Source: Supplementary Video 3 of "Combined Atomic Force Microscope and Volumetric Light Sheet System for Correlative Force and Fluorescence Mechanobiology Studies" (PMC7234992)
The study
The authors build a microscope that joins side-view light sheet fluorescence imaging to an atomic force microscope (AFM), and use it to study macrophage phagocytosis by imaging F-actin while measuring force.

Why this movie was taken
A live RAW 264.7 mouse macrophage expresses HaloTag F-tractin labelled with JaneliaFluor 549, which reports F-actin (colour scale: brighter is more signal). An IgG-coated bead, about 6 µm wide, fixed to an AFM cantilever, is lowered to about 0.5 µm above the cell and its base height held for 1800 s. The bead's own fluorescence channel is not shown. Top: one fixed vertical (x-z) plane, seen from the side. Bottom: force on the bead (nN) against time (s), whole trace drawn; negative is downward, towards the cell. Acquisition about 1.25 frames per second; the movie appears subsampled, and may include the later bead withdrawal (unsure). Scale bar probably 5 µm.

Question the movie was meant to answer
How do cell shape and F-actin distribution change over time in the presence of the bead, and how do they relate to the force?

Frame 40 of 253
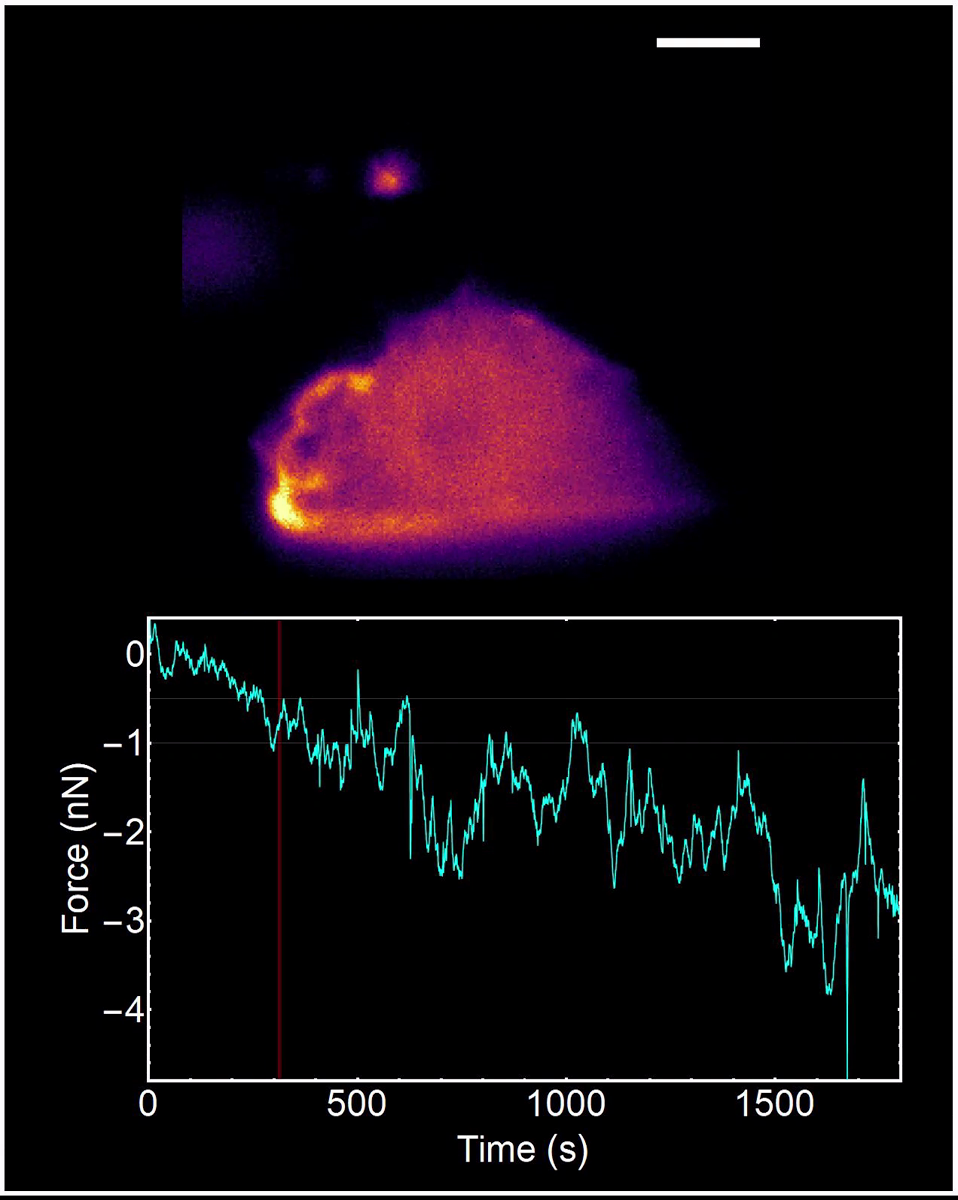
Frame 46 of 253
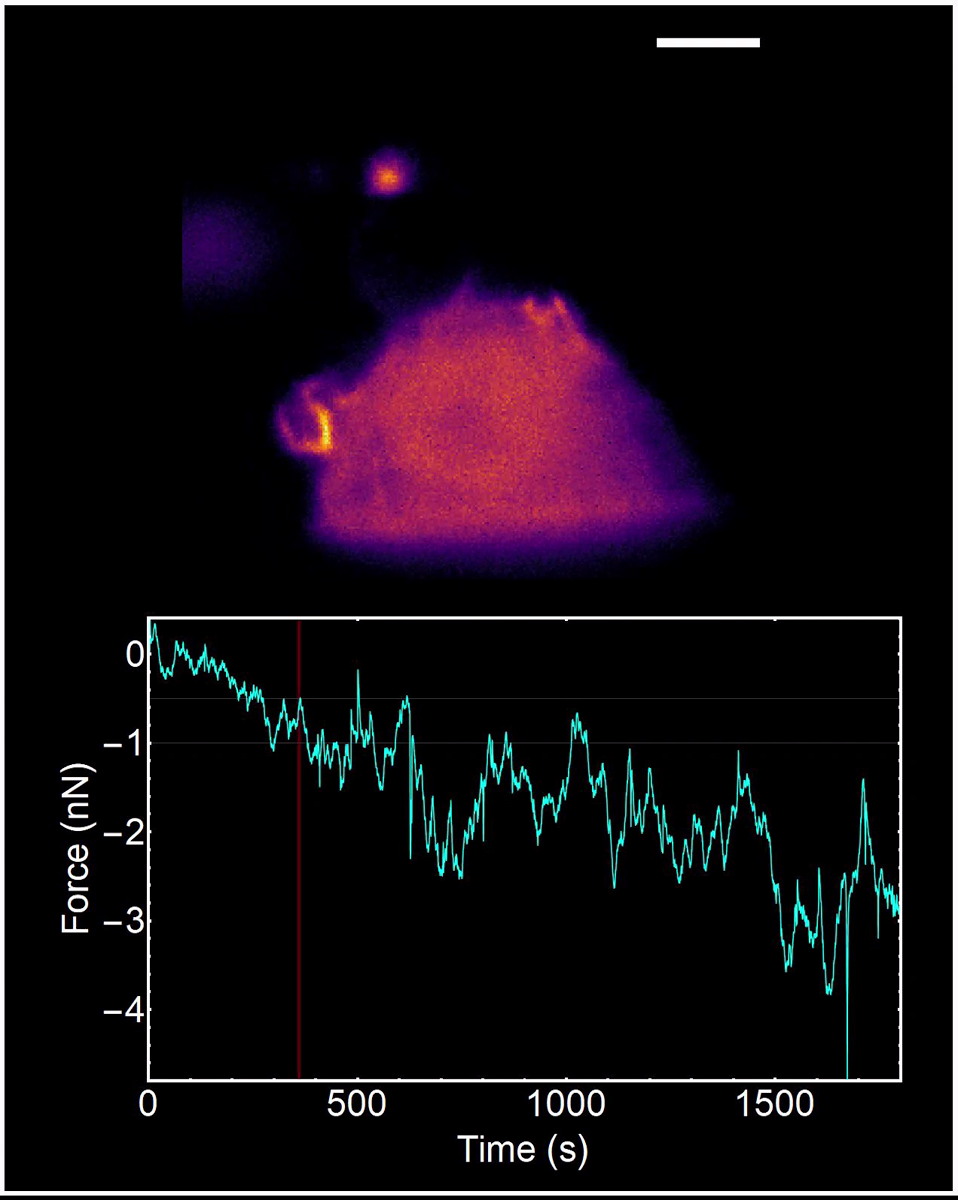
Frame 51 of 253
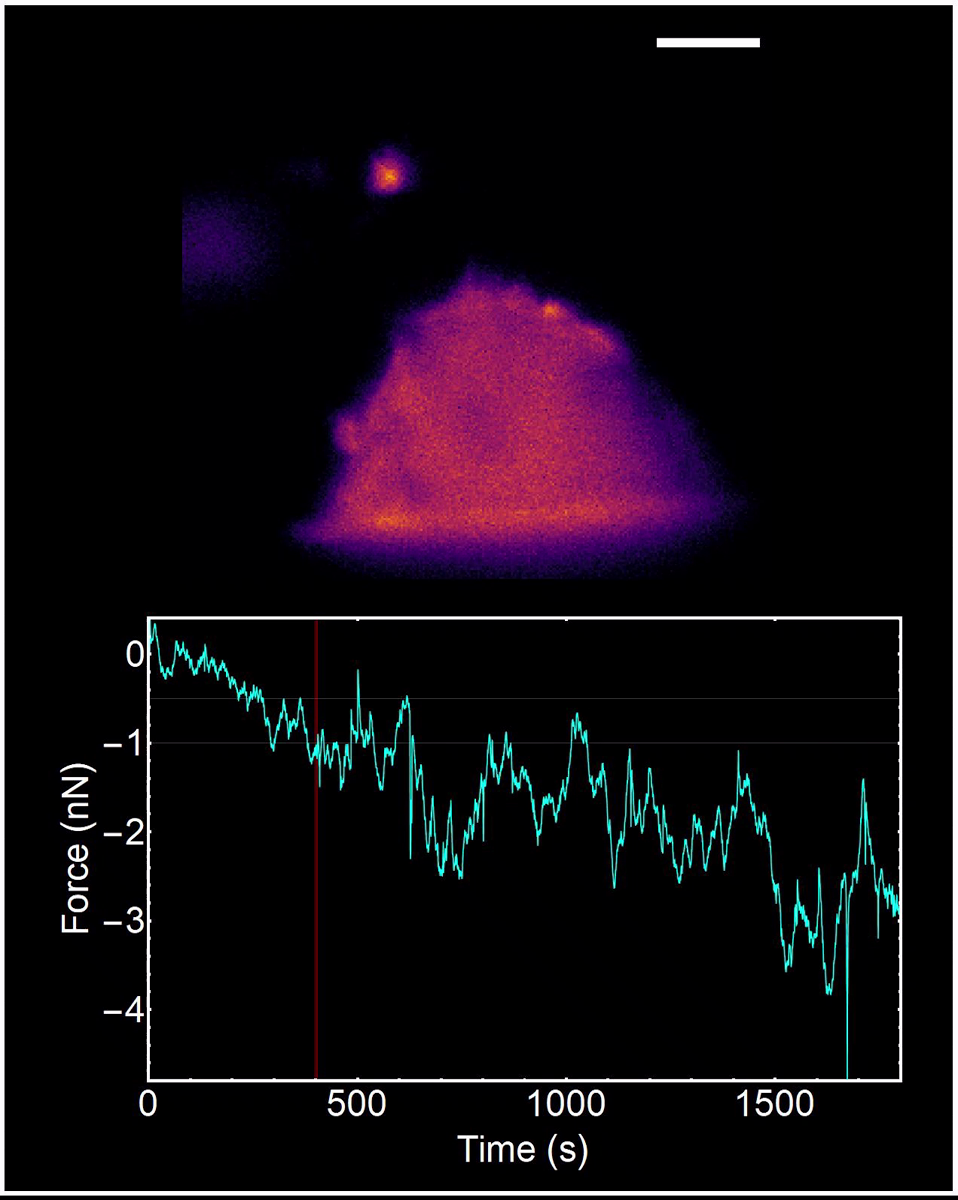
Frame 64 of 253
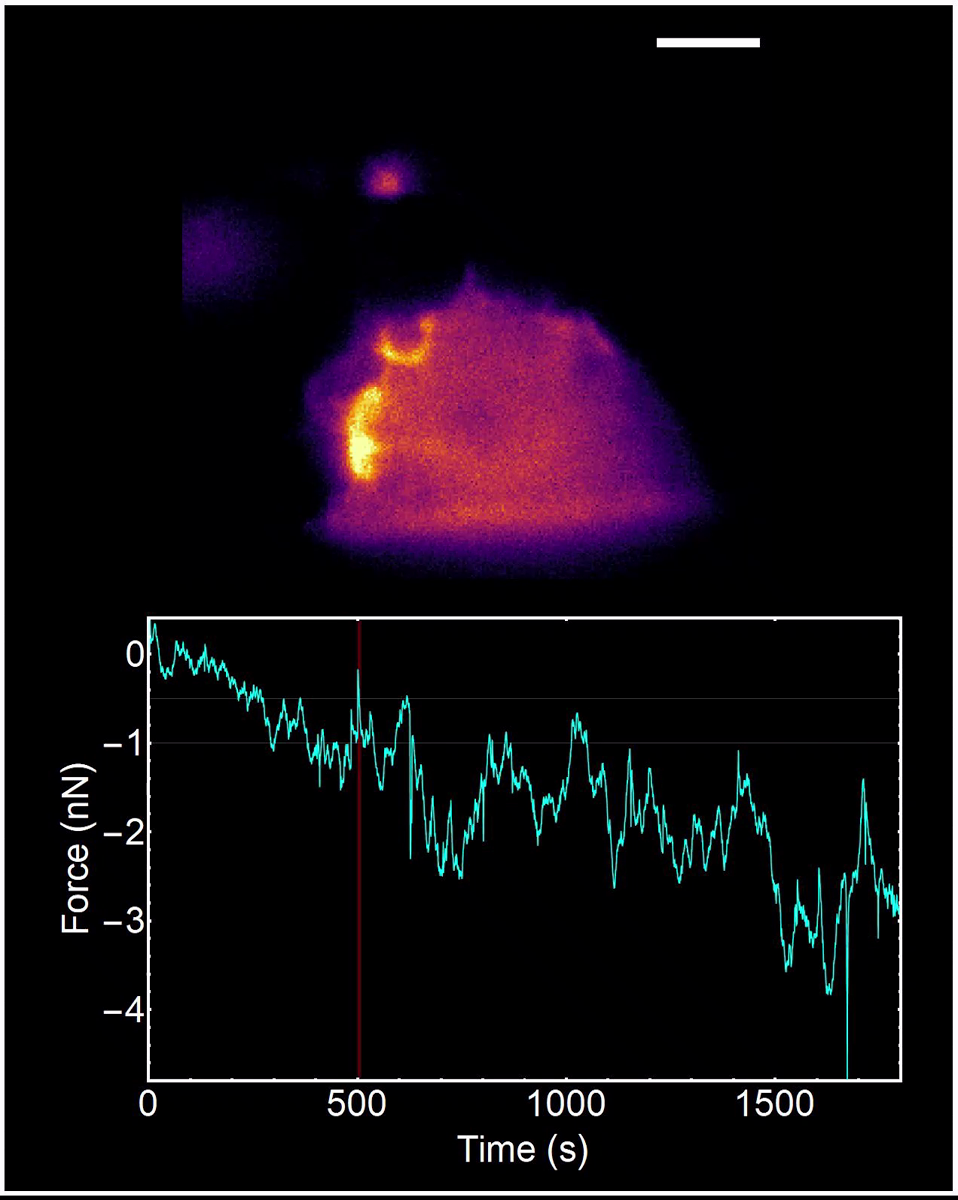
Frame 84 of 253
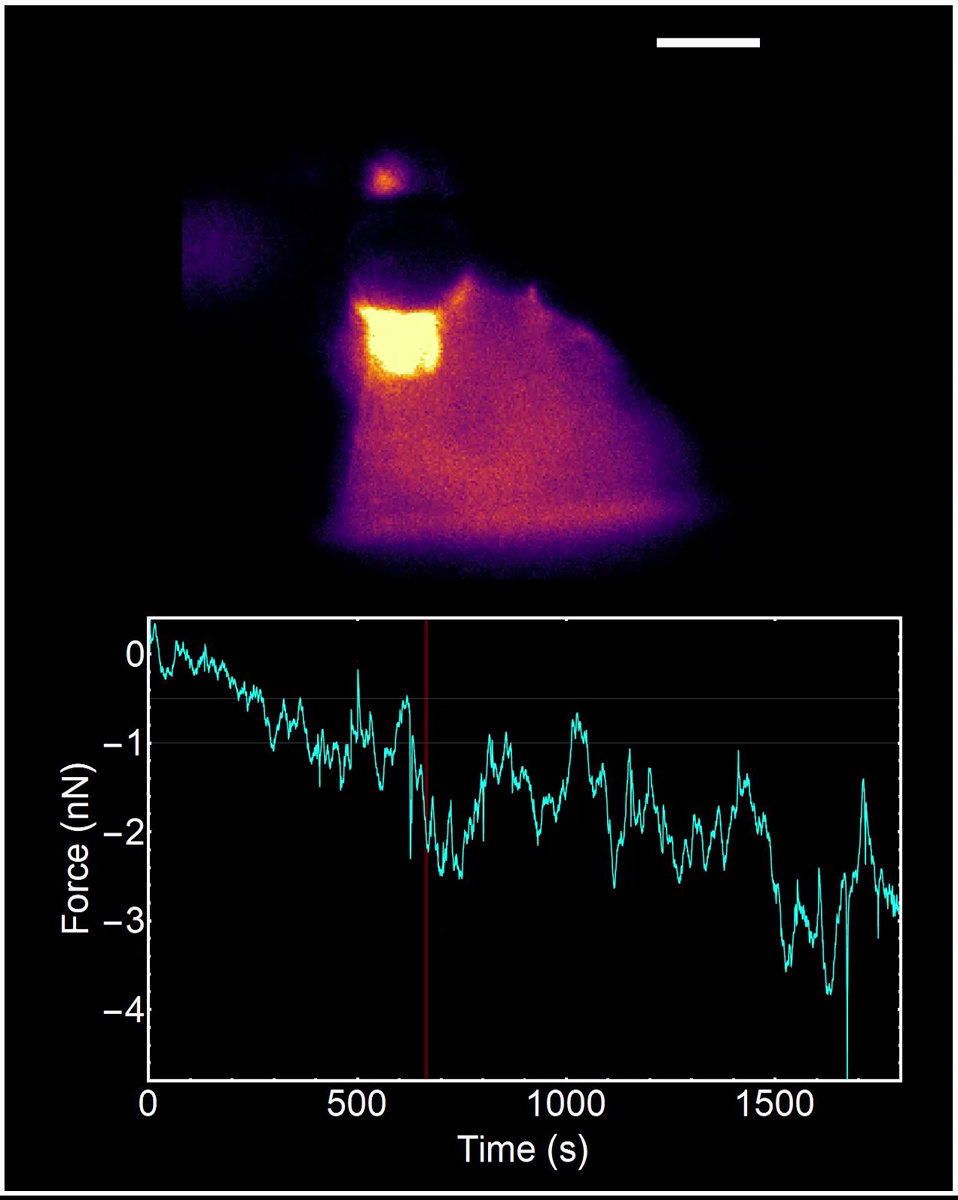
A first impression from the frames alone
F-actin flashes on the bead-side flank recur when the load on the bead is easing. The notes compare force mainly with F-actin around the bead, where no correlation was found. The flank looks different. A bright flank arc or cup at frames 40-46 (about 310-360 s) goes with easing from about -1.1 to -0.5 nN, and when that cup collapses by frame 51 the load doubles. The saturated flank band at frames 64-65 coincides with the brief relief to about -0.2 nN near 500 s. The flashes at about 590-612 s precede the -0.5 nN maximum. The flash beside the block at frame 101 (about 800 s) falls in the rise from -2.5 towards -1 nN. The flank focus and bulge at frame 123 precede the -0.7 nN maximum near 1030 s. Protruding flank actin could push up or shift pressure under the bead, or contraction and protrusion could alternate. The later flank tail (frames 217-226) does not follow the pattern, and I may be selecting matching events.

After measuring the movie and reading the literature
Flank actin flashes while bead pull relaxes
In one macrophage of three tested, F-actin on the cell side nearest the bead brightened more often while the cell's downward pull on the bead was easing, but only in the stretch from about 5 to 17 minutes of a 30 minute hold.

What went against the claim comes first. The link was found in one of three experiments tested, and in one of three stretches of that recording. The tests of cause, inhibition of Arp2/3, Rac or myosin, cannot be run on these movies.

A macrophage holding an IgG bead pulls it down, and the pull waxes and wanes by one or two nanonewtons. The first reader thought that F-actin on the cell side below the bead flashes while the pull is easing. The flashes are real: arcs, small cups and bands at the left edge until about frame 129, with no equivalent bright pixels on the opposite flank.

I recovered force from the plot and actin from the colours, with a strip following the cell edge. In frames 37-130 flank actin follows the rate at which force changes (r=+0.41 to +0.50), not its level. Of the 24 brightest frames, 20 fall during easing, against 25 of the 70 others. The opposite flank, dorsal cortex and cell body show none of this, though the basal margin does weakly. It survives removal of all five of the reader's events and a scan across windows, so the reader's matching alone does not explain it.

The rule is loose. The cup at frames 46-50 is brightest while the pull deepens. In the same stretch all 5 large easing steps have a strong flash within three frames, but so do 4 of 8 large deepening steps, and the 8 later easing steps have none. In the second cell (Video 4) the same measurement gives +0.02 to +0.25 in the matching window and about zero overall, although it recovers a negative cup-force relation like the one the paper reports. The volume render shows nothing, but is a weak test.

Mechanism is untested. If flank protrusion pushed the bead up, outward edge movement might follow easing; it does not (r=+0.09). Brightening on the rise, about 24 s before the force maximum, fits a local cycle of ruffling and pulling (inference). Chance in a single cell is almost as likely.

The nearest known work is the source paper. Its Fig. 4 correlates left-edge actin with force in another cell, with the sign changing during the process, and proposes competing polymerisation and contraction. What is left as new is small: in this one cell, flank actin tracks unloading rate for about 12 minutes. I did not find that in the papers searched. The authors' raw data and third analysed cell, tested against force rate, would show whether it is general.

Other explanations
1. Coincidence of two slow signals in one cell, window chosen after viewing (about 35%). For: 0 of 2 replications, nil in frames 5-36 and 131-225, a control ROI reaching p=0.009 elsewhere. Against: window-scan p=0.001-0.006 and surrogate tests.
2. Protruding flank actin pushes the bead up or shifts pressure (about 12%). For: flashes precede force maxima by about 24 s; cross-section area relates weakly to rate (+0.37, p=0.047). Against: outward edge position does not (+0.09), nor apex height (-0.23, ns); the bulging cup at frames 46-50 ends in deepening.
3. Imaging or plotting artefact: focus, bleaching, saturation, light from the contact block (about 8%). Against: body-normalised r stays +0.15 to +0.50; the contact ROI has the opposite sign; flashes are distinct arcs and cups. For: body signal falls by about a quarter over the hold and the display saturates, so weak late flashes could be under-counted by a fixed threshold, though the mean trace shows nothing late either. Movement of structures in and out of the single plane cannot be excluded.

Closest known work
Nearest, opened: PMC7234992 (source). Same assay and the same idea of left-edge actin against bead force, in another cell. It uses force level in 240 s windows. Left as new: in Video 3 only, flank actin tracks the rate of force, in one stretch.
PMC8585483 (opened, passages): macrophages show net pulling in early cups and compression later, with Arp2/3 actin teeth and late myosin II; target-surface forces, no off-contact flank signal in the passages read.
PMC3029235 (opened, passages): neutrophil model of push versus pull at the target; no fluctuating flank actin in the passages read.
PMC5784156 (opened; my terms hit only one data-processing passage): earlier side-view AFM instrument.
PMC3091878 (abstract only): T-cell forces measured with a force probe.
PMC8355319 (abstract only): macropinosomes from ruffles by lattice light sheet, likely the same kind of structure as the flank cups (inference); no force in the abstract.

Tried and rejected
Force level at zero lag with flank actin: nil. Outward edge position, apex height, dorsal cortex, right flank and body against force rate in frames 37-130: no relation. Basal strip: weaker positive (+0.32, p=0.04). Contact mean against force level: +0.39 at lag 0, so the contact also varies with force, but not with the flank's phase. Paper-style 240 s windows on Video 3: mixed, -0.35 to +0.68. Any-lag test on the lower-strip mean: not significant. First Video 5 run ran out of memory, redone. A check failed on an import.

